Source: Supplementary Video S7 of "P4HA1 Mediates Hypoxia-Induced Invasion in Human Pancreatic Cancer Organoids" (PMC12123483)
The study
The authors grow organoids from patients' pancreatic ductal adenocarcinomas, embed them in collagen I gel, and film them in normal (20%) or low (1%) oxygen. They also raise or lower P4HA1, a collagen-modifying enzyme, with lentivirus, and ask whether oxygen and P4HA1 affect invasion into the gel.

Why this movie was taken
It is the control for the P4HA1 overexpression experiment, paired with Video S8 (overexpression). The organoid carries the empty vector and is kept in normal oxygen. The patient line is not stated for the movie; the experiment used two, PDO4 and PDO11. Single panel, transmitted light (differential interference contrast, 10× objective), with no fluorescent marker shown. The methods give one image every 30 min for normal oxygen, over 3 to 4 days, at 37°C; no clock is printed. Scale bar 100 µm.

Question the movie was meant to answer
How do the shape and outline of a control organoid in collagen I change over several days, and does it extend into the surrounding gel or not?

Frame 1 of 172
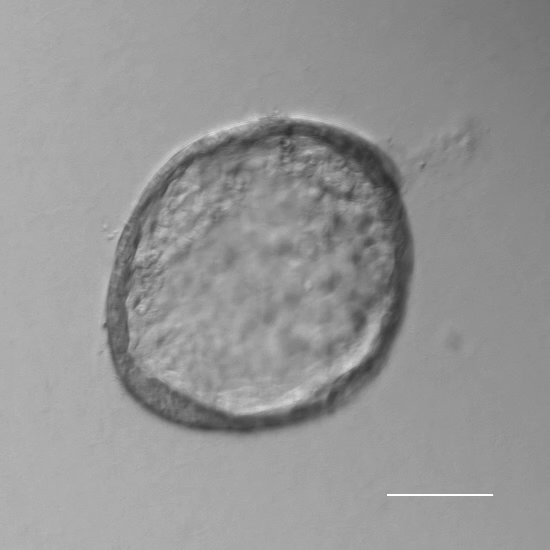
The tumour cells have organised as a hollow cyst, an epithelial shell around a single large lumen, recalling the duct from which pancreatic adenocarcinoma takes its character. In such cysts, the apical faces usually line the lumen and the basal faces grip the matrix through integrins. Ion transport draws water inward, and the resulting pressure stretches the wall while junctions and cortical actomyosin resist it. Collagen I, the main fibrous protein of the tumour stroma, gives the basal side something to pull on, remodel and possibly invade. P4HA1 hydroxylates collagen prolines, which stabilises the triple helix, and it needs oxygen to do so. This organoid carries only the empty vector in normal oxygen, so it sets the baseline for invasion without added P4HA1.

At the start the cyst is inflated and intact, nearly 300 µm across, with a wall roughly 20 µm thick that is somewhat thicker along parts of its circumference. The mottled texture across its middle is probably the out-of-focus epithelium above or below, perhaps with shed material in the lumen. The basal outline is smooth, with no strands or leader cells entering the gel. Small granular material lies just outside, including a faint trail on one flank; it could be debris or remnants of earlier cell contact, and this frame cannot say which.

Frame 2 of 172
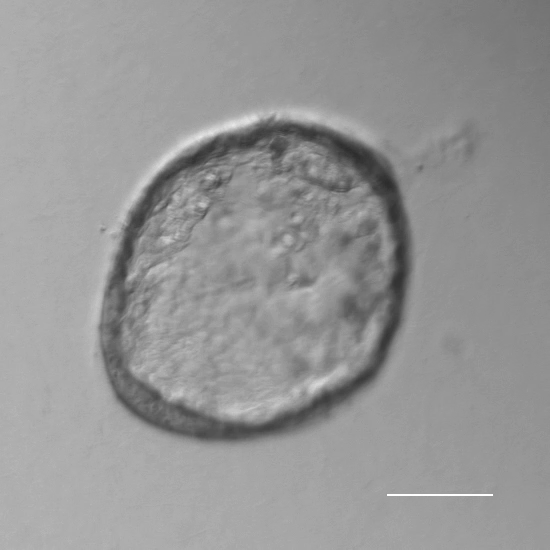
The cyst keeps its barrier and has probably begun to inflate over this first interval, about half an hour by the stated imaging rate. The lumen stays open and the epithelial shell is continuous; the diameter is still close to 300 µm, but the thick end pushes out by nearly 10 µm while distant material in the gel shifts by only a micrometre or two, so stage drift does not explain it. Fluid drawn into the lumen may be stretching the wall there, with some redistribution of actomyosin tension along the adjoining flank, which looks slightly flatter. Some of the apparent gain could come from the softer focus of this frame.

Round, refractile bodies and cell-like contours now stand out across the lumen. They probably belong to epithelium or shed cells brought into focus, rather than newly made structures. The thickened wall segment stays in the same place, giving no sign that the whole cyst is rotating. The basal surface sends no protrusions into the collagen, and the faint granular trail persists without cells visibly entering it.

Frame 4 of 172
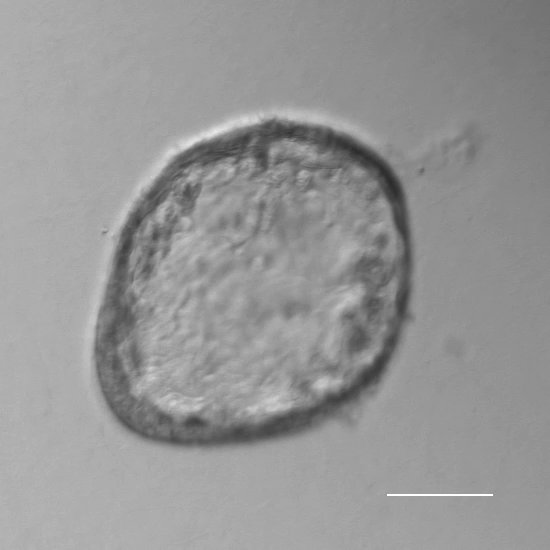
The epithelial shell is reshaping itself while the cyst inflates. Over about an hour the thick end pushes out roughly another 8–10 µm, its thickening spreads up the adjoining flank, and the opposite shoulder flattens, making the outline more pear-shaped; the section grows by about 5%. Material far off in the gel moves only 2–3 µm, so drift explains little of this bulge. The lumen remains open, which points to continued fluid entry stretching the wall, along with a redistribution of cells or tension.

Cells or clumps on the wall also shift: a notch and a textured patch slide one way around the circumference while a dark mass near the opposite wall moves the other way. That is not whole-cyst rotation. It probably reflects cells crawling or rearranging within the sheet, though shifting focus contributes to the changing texture.

Small fuzzy tufts now project from the basal surface opposite the thick flank. One was faint earlier and becomes clearer. They could be short protrusions testing the collagen, or attached debris; no cell strand has entered the gel.

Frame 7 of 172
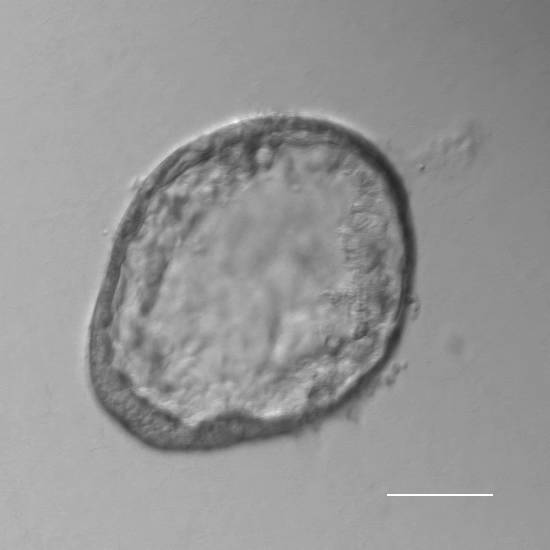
The cells are concentrating at the thick end of the cyst, where the shell now reaches about 30 µm and a mound of cells rises into the lumen, while the adjoining flank thins to roughly half that or less. The thickening noted earlier on that flank therefore did not keep spreading. Cells probably moved toward the end or became taller there, while the flank was stretched, although proliferation cannot be excluded and a changing focal plane affects apparent thickness. The end bulges about 5 µm farther in roughly 1.5 h, and the cyst widens slightly, so the lumen is probably still pressurised and its barrier intact.

The basal tufts persist and sharpen into a few beads and short spikes, and another small body appears on the opposite flank early in the interval. These could be blebs, extruded fragments or fine protrusions pulling on collagen. The broad bulge keeps a smooth front without leader cells, so this looks like reshaping of a cohesive epithelium, not strand invasion.

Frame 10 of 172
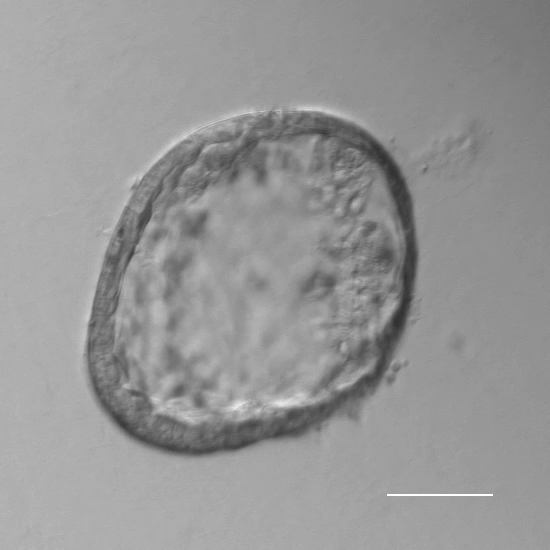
The epithelium is evening out rather than continuing to pile cells at one end. Over about 1.5 h the mound at the thick end sinks into a broader band of wall about 25 µm deep, while the adjoining flank thickens from roughly 15 to 20 µm or more. The earlier idea of cells steadily concentrating at that end therefore needs revising: the crowding was transient. Cells probably spread sideways or changed height as tension eased, although some of the apparent thickening may come from a shift in focus. Fine transverse lines crossing the flank look like lateral borders, suggesting cells that span the wall there.

The thick end becomes rounder and the cyst lengthens by only a few micrometres, so pressure and barrier seem to be holding. Along the opposite, thin wall a clump of cells becomes more distinct beside the lumen; it could be an inward fold, shed cells or epithelium coming into focus. The basal beads and spikes persist without lengthening, and no strand enters the collagen.

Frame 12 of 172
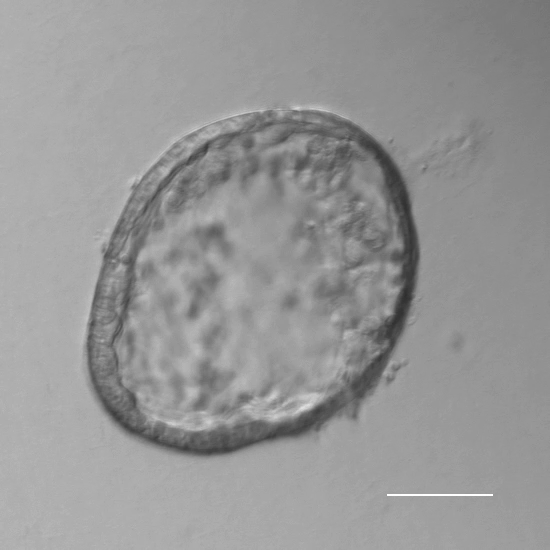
The epithelium is still redistributing its cells within an almost fixed outline. Over about an hour the basal wall of the thick end thins from roughly 35 to 25 µm, while the adjoining flank thickens to about 30 µm and takes on a scalloped luminal edge. The evening-out described earlier therefore looks less like a settled state than one moment in a shifting pattern of wall height. Farther along that flank the ragged luminal mass gives way to a smoother, narrower wall, ending at a step marked by a transverse border and a small round body, possibly a cell edge or shed fragment.

Blurred patches across the lumen advance steadily toward the opposite thin wall, by about 10 to 35 µm. Their shared direction fits cells migrating in the out-of-focus epithelium, at speeds typical of epithelial sheets, although drifting luminal material or a tilted rotation remains possible. The basal tufts stay put and barely change, so this motion is not yet becoming invasion.

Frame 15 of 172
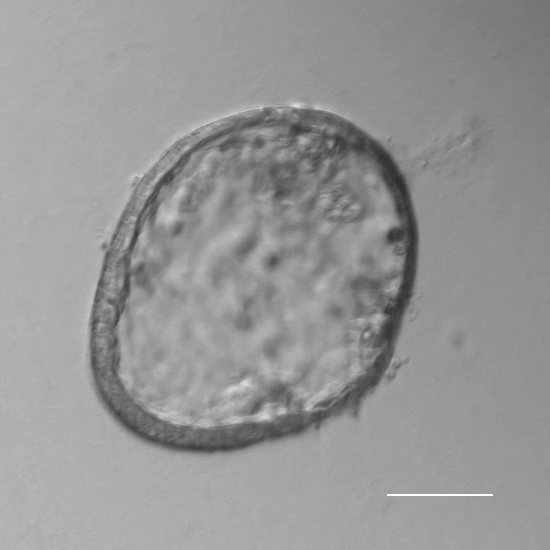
The epithelium now looks less like cells shuffling locally and more like one sheet circulating together. Blurred patches continue toward the thin wall at about 30–40 µm/h, while a sharper granular cluster near that wall moves the other way, back across the lumen, by nearly 20 µm in 1.5 h. Opposite motion at apparently different depths fits rotation about an axis in the image plane, so my early dismissal of whole-cyst rotation was too broad. Other epithelial spheres rotate by collective crawling on matrix, but stirred luminal contents remain possible here.

The basal spikes and beads stay fixed in the gel. If the sheet is turning, they are more likely matrix-bound remnants or debris than stable extensions of moving cells.

The thick flank thins from about 30 to 22–25 µm, and the end pulls in slightly. A dark, rounded body about 15 µm wide becomes distinct beside the thin wall, perhaps a dividing or extruding cell. No strand enters the collagen.

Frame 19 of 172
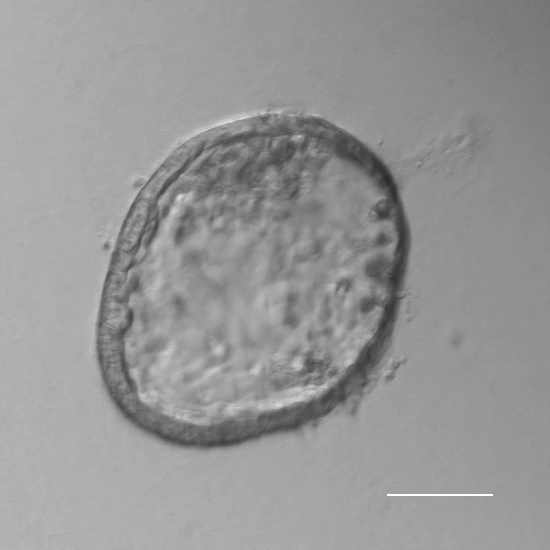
The cyst is partly deflating or contracting, the first clear departure from inflation. Its width falls from about 310 to 295 µm and its long axis by 15–20 µm, mostly in the second hour. Distant gel material holds still, so drift cannot explain it, but a speck just outside the thick flank moves inward by nearly 10 µm with the surface, showing that the neighbouring gel is mechanically coupled to the epithelium. A slow fluid leak or stronger actomyosin contraction could do this; the shell looks continuous and no rupture is visible. As tension falls, cells along the thick flank bulge into the lumen, giving it a scalloped edge.

The retreating basal surface leaves the beads and spikes behind. A thin thread spans one new gap, and the nearby wall looks ragged, suggesting retained adhesions or matrix attachments rather than outgrowth.

Wall features now drift one way around the circumference at about 7–10 µm/h, with the granular cluster moving toward the thick flank and a darker clump toward the thin wall, which strengthens collective rotation. The rounded dark body rides along that wall for 2 h without visibly dividing, which favours an extruding or dying cell over mitosis. No strand enters the collagen.

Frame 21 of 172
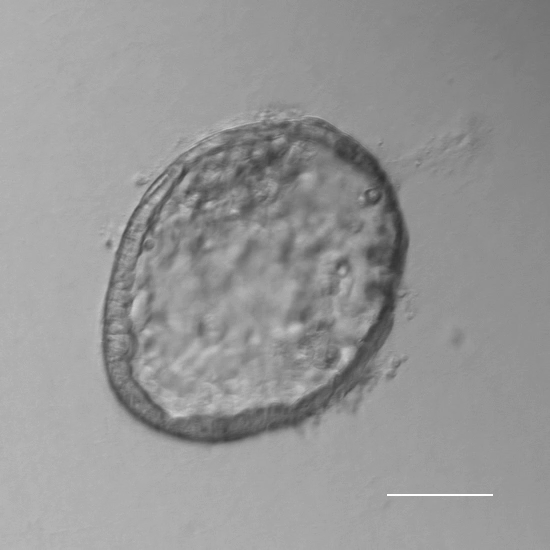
The epithelium now appears to circulate around its own circumference while the cyst keeps shrinking. Over about an hour, cell bulges and a small body beside the thin wall shift some 12–18 µm away from the spiked flank. A lump on the thick flank slides about 20 µm toward the thick end, and a kink in the inner wall there moves on toward the spikes. These displacements share one direction around the outline, which strengthens the case for collective rotation, probably about an axis oblique to the image; shape change may add to some of them. The spikes stay put, so the sheet probably slides past them.

The basal surface withdraws another 5–10 µm along the thick flank, its shoulder and the end, leaving fuzzy material in the gel, but barely moves at the thin wall. The thick flank's scalloped luminal edge smooths and lateral borders become clearer, suggesting tightly packed columnar cells. The rounded body separates from the wall into the lumen, supporting extrusion. Nothing invades the collagen.

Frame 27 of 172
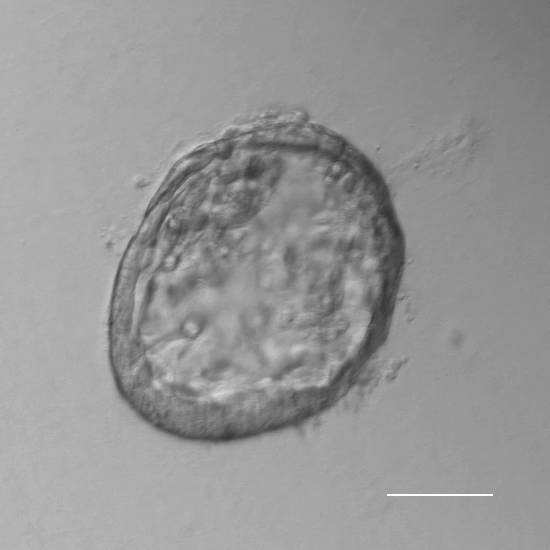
The epithelium keeps shrinking around its lumen, and the wall is now taking up the slack by thickening and folding. Over about 3 h the cyst narrows by another 10 µm or so. Its thick end holds almost the same basal position while its wall deepens inward from about 23 to 35 µm. Cells there probably become taller as pressure falls or actomyosin contracts, though crowding or an oblique view could add to this.

The shoulder above the thick flank withdraws 10–15 µm, and parallel contours appear in its wall, probably buckled epithelium or overlapping cells. A granular mass beside it gathers into clearer clumps, and a refractile body appears in the lumen at the end of a fine line, possibly a fold or shed cell.

The sheet still circulates around the outline, at about 5–9 µm/h along the wall until it slows in the last half hour. The rounded body near the thin wall travels about 40 µm in this direction, and a second granular cluster, between it and the spikes, moves about as far. The granular cluster nearer the shoulder advances only about 15 µm and then stalls, so the turning is fading unevenly. Lumpy material left outside the retreating shoulder forms no strand into the collagen.

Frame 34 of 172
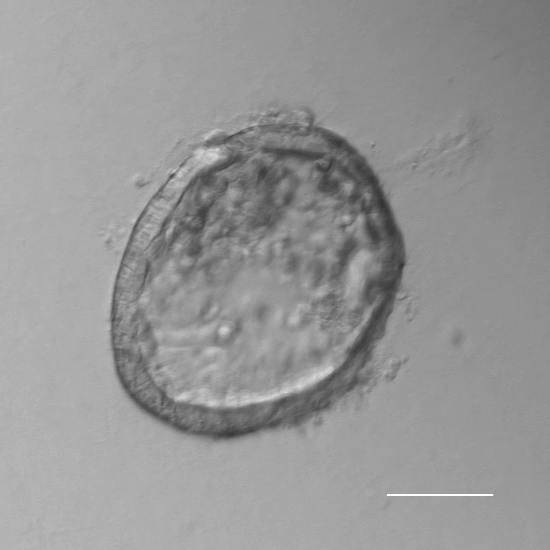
The cyst still shrinks, more slowly, and its epithelium stops circulating as it settles into a more even, tightly packed layer. Over about 3.5 h the section loses another 3–4%, with most of the outline retreating 3–7 µm, while the wall thins from about 35 to 27 µm at the thick end and deepens from about 20 to 28 µm along the thick flank. Regular transverse borders now run from that flank up its shoulder, suggesting a single layer of columnar cells. The shoulder's parallel contours merge into this band, so a buckled or overlapping sheet has probably flattened out, although a focus shift could help reveal the borders. The luminal edge of the thick end also smooths, as if local crowding had eased.

Circulation around the wall halts within the first hour, and in the last hour and a half the contents edge back the other way at 2–4 µm/h. The rounded body creeps about 20 µm farther in its old direction before it stops, and the granular cluster near the shoulder reverses. Tighter lateral packing or firmer matrix adhesion could brake the sheet. The refractile body moves about 30 µm farther from the wall, still trailed by fine lines, which suggests shed material on a mucus strand or a fold. A small lump appears outside the shoulder, perhaps a bleb or extruded cell; no strand enters the collagen.

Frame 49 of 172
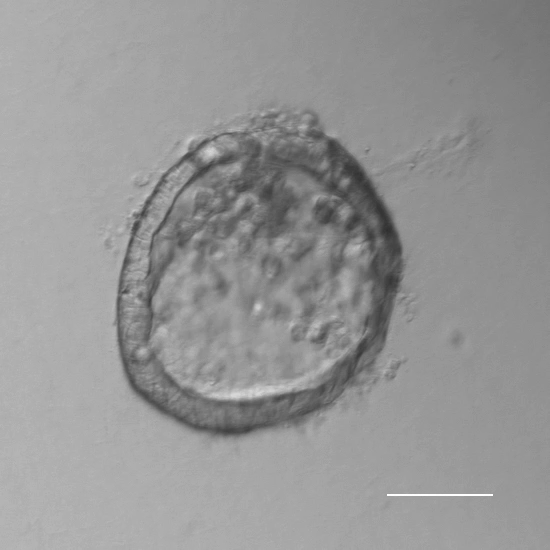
The epithelium is compacting into a more uniform ring as the cyst slowly contracts: over about 7.5 h its outline shrinks by roughly 10 µm across. The thick flank and thick end both hold a wall of about 30 µm, and a similar band with a clear inner edge now extends over the shoulder, where the wall looked thinner and disordered. The same cells probably cover a smaller surface by standing taller, as slow fluid loss or actomyosin contraction lowers tension; a focus change may sharpen that inner edge.

The sheet and its contents drift gently back against their earlier circulation, at about 2–3 µm/h, and then come to rest within about 5 h. The refractile body drifts about 40 µm inward, mostly in the first few hours, then nearly stops as its fine lines vanish and it dims. This favours shed material over a fold. Near the thin wall the granular cluster resolves into rounded bodies, probably shed or dying cells, and a small rounded body persists within the thick flank. The beads and lumps outside remain as the basal surface retreats, and no strand enters the collagen.

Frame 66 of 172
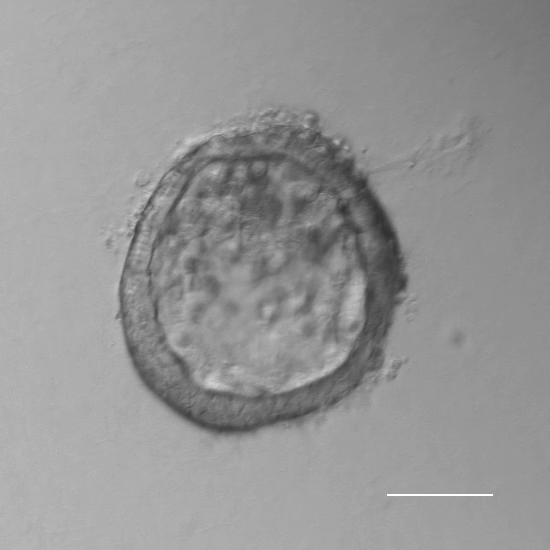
The epithelium now thickens inward while its basal outline changes little, so the lumen narrows faster than the cyst. Over about 8.5 h the width holds, but the corner between thick end and thick flank still withdraws by 5–9 µm, continuing the slow contraction there. Mostly in the second half, the thick end deepens from about 30 to 37 µm and that corner bulges into the lumen. The formerly thin wall gains a clear inner edge and a depth near 30 µm, closing the ring, though focus may help reveal that edge. Contraction of the same cells over a smaller surface is no longer enough by itself: cells have probably grown, divided, or moved in from above or below this plane.

The luminal bodies near the formerly thin wall barely drift for most of the interval, then become indistinct, so circulation is not evident. The rounded body in the thick flank disappears.

Small beads roughen the basal surface above the formerly thin wall, and a dark knob about 10 µm wide appears beside the old spikes. They could be blebs, extruded cells or short protrusions; none extends as a strand into the collagen.

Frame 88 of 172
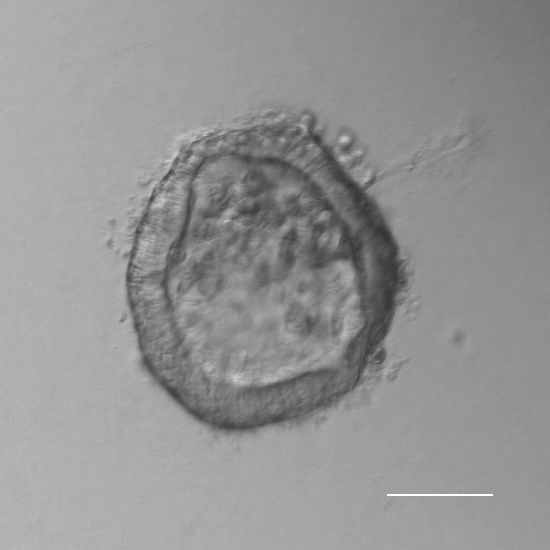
The epithelium carries on its slow contraction, gathering into a taller wall around a smaller lumen. Over about 11 h the cyst narrows gradually by some 10–15 µm, while its length hardly changes. The lumen narrows by about 20 µm as the wall reaches roughly 35–40 µm along the thick flank, shoulder and thick end. Wall area in this plane rises only modestly, so cells standing taller could largely explain this interval, probably through fluid loss or actomyosin tension. Clear transverse borders support closely packed columnar cells.

An inward bulge at the shoulder forms within a few hours, then merges into a more even wall; cells probably redistributed laterally. The outline becomes more angular, consistent with uneven tension or retained collagen attachments. A rounded body stays against the thick flank's luminal face for over 5 h, perhaps an extruded cell.

Outside the formerly thin wall, the surface beads become distinct rounded bodies as the epithelium retreats, favouring extruded cells or large blebs over protrusions; they separate before a small refocus early in the interval, so this is not only a focus effect. No strand enters the collagen.

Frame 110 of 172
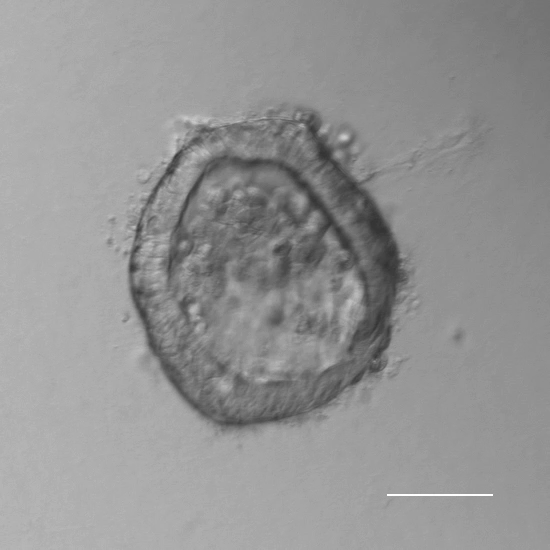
The epithelium is redistributing its mass while contraction slows to a few micrometres over about 11 h. The formerly thin wall, toward the shoulder, deepens from about 30 to 40 µm or more, mostly in the first 5 h, and the end opposite the thick end reaches about 37 µm with clear transverse borders. The thick end itself stays near 40 µm. Cells probably moved in from neighbouring regions or became taller; division or a change in the plane of section could contribute. The lumen still shortens slightly, so the whole ring is now a tall, apparently columnar layer.

The shoulder pulls inward by roughly 10 µm, while a ragged flap appears within a few hours and persists some 15 µm outside it. This could be stretched matrix attachment, shed material or a short protrusion, but it has not lengthened into a strand.

The rounded body on the thick flank's luminal face persists throughout without visibly dividing, and other rounded bodies crowd the lumen, consistent with retained shed cells. The control organoid remains cohesive, without clear collagen invasion.

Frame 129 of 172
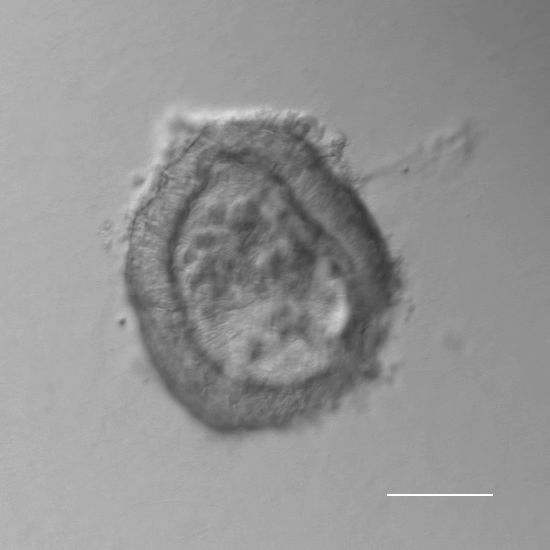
The epithelium has stopped contracting in this plane but keeps thickening into its lumen. Over about 9.5 h the outer width and length change by only a few micrometres, while the lumen narrows from about 185 to 160 µm across its middle. Most of this comes from the formerly thin wall near the old spikes, which reaches about 40 µm. Its inner edge steps inward mainly in the last 1.5 h, suggesting a buckle or crowded cells bulging inward, though a late focus shift exaggerates the change. The thick flank also gains a continuous luminal edge where it was ragged, so the ring looks closed and probably still polarised.

Rounded bodies stay crowded in the lumen. One near the thick end drifts inward about 20 µm without visibly dividing, consistent with a shed cell.

Outside, the flap at the shoulder and nearby surface material form a broader bright fringe, and the basal edge near the spikes looks rougher. Defocus or retained debris could explain both, and no cell strand enters the collagen.

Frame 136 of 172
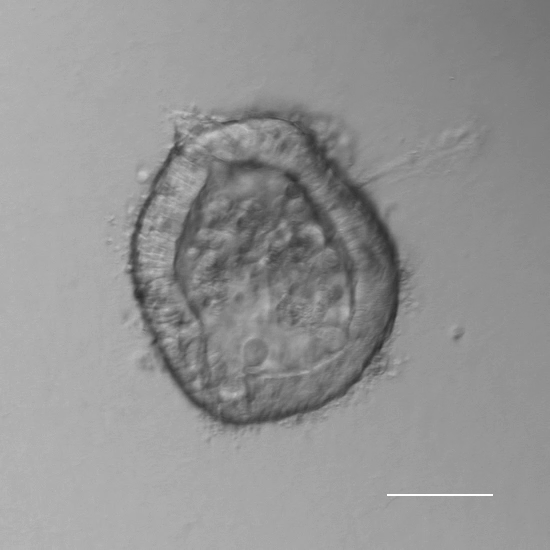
The epithelium keeps its size and closed ring over about 3.5 h while its luminal face evens out. The inward step near the old spikes softens gradually, and a small angular break where the shoulder meets the thin side also disappears. The crowding or buckle I proposed was therefore brief, or largely a focus effect.

The abrupt final change is mostly a refocus. At this level the wall is about 40–45 µm deep, with a crisp basal edge and fine transverse borders, strengthening the reading of tall columnar cells. The lumen is packed with granular, rounded bodies. The one near the thick end resolves as a smooth sphere about 25 µm across, probably a swollen shed cell or vesicle. A bright pocket in the wall beside it could be a vacuole, a gap or a rounded cell.

The shoulder flap now shows fine fibres meeting a pointed corner, favouring a tethered matrix attachment over a migrating cell. Short fuzz lines the basal surface near the spikes and thick end, but no strand enters the collagen.

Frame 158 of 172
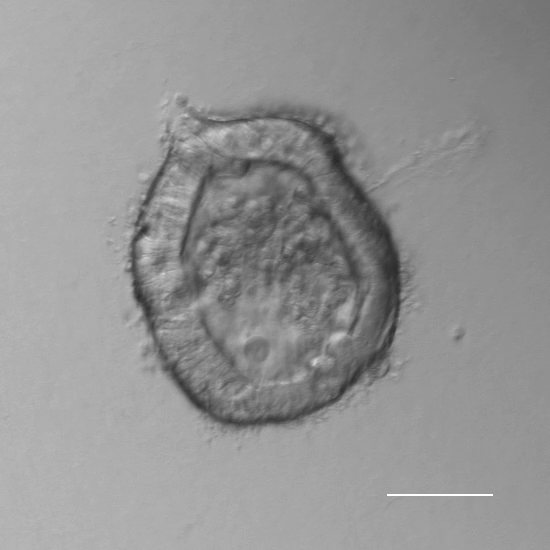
The epithelium is now being drawn into a point at the shoulder, while the rest of the organoid holds its size for 11 h. There the blunt corner gradually becomes a beak with concave sides, extending perhaps 10–15 µm. A rounded body about 10 µm wide appears at its tip in the last few hours and could be a bleb, an extruded fragment or a cell. My tethered-flap reading was too passive: cells now seem to fill the corner, perhaps pulling on collagen through adhesions there, although its translucent, fibrous outer part could be matrix. It is the nearest thing to outgrowth so far, but it remains short, broad-based and attached, with no strand or detached migrating cell.

The broken inner edge between thick flank and thick end becomes a smoother columnar wall as the bright pocket disappears. Lumen width hardly changes, so inward thickening has largely paused. The large luminal sphere wobbles about 10 µm without dividing, still suggesting a swollen shed cell or vesicle. A smaller rounded body beside the shoulder's apical face keeps nearly the same place throughout, and about 7 h into the interval a second one, some 15 µm wide, rises from the apical surface nearer the beak and stays there. The second fits a cell rounding up or being extruded into the lumen.

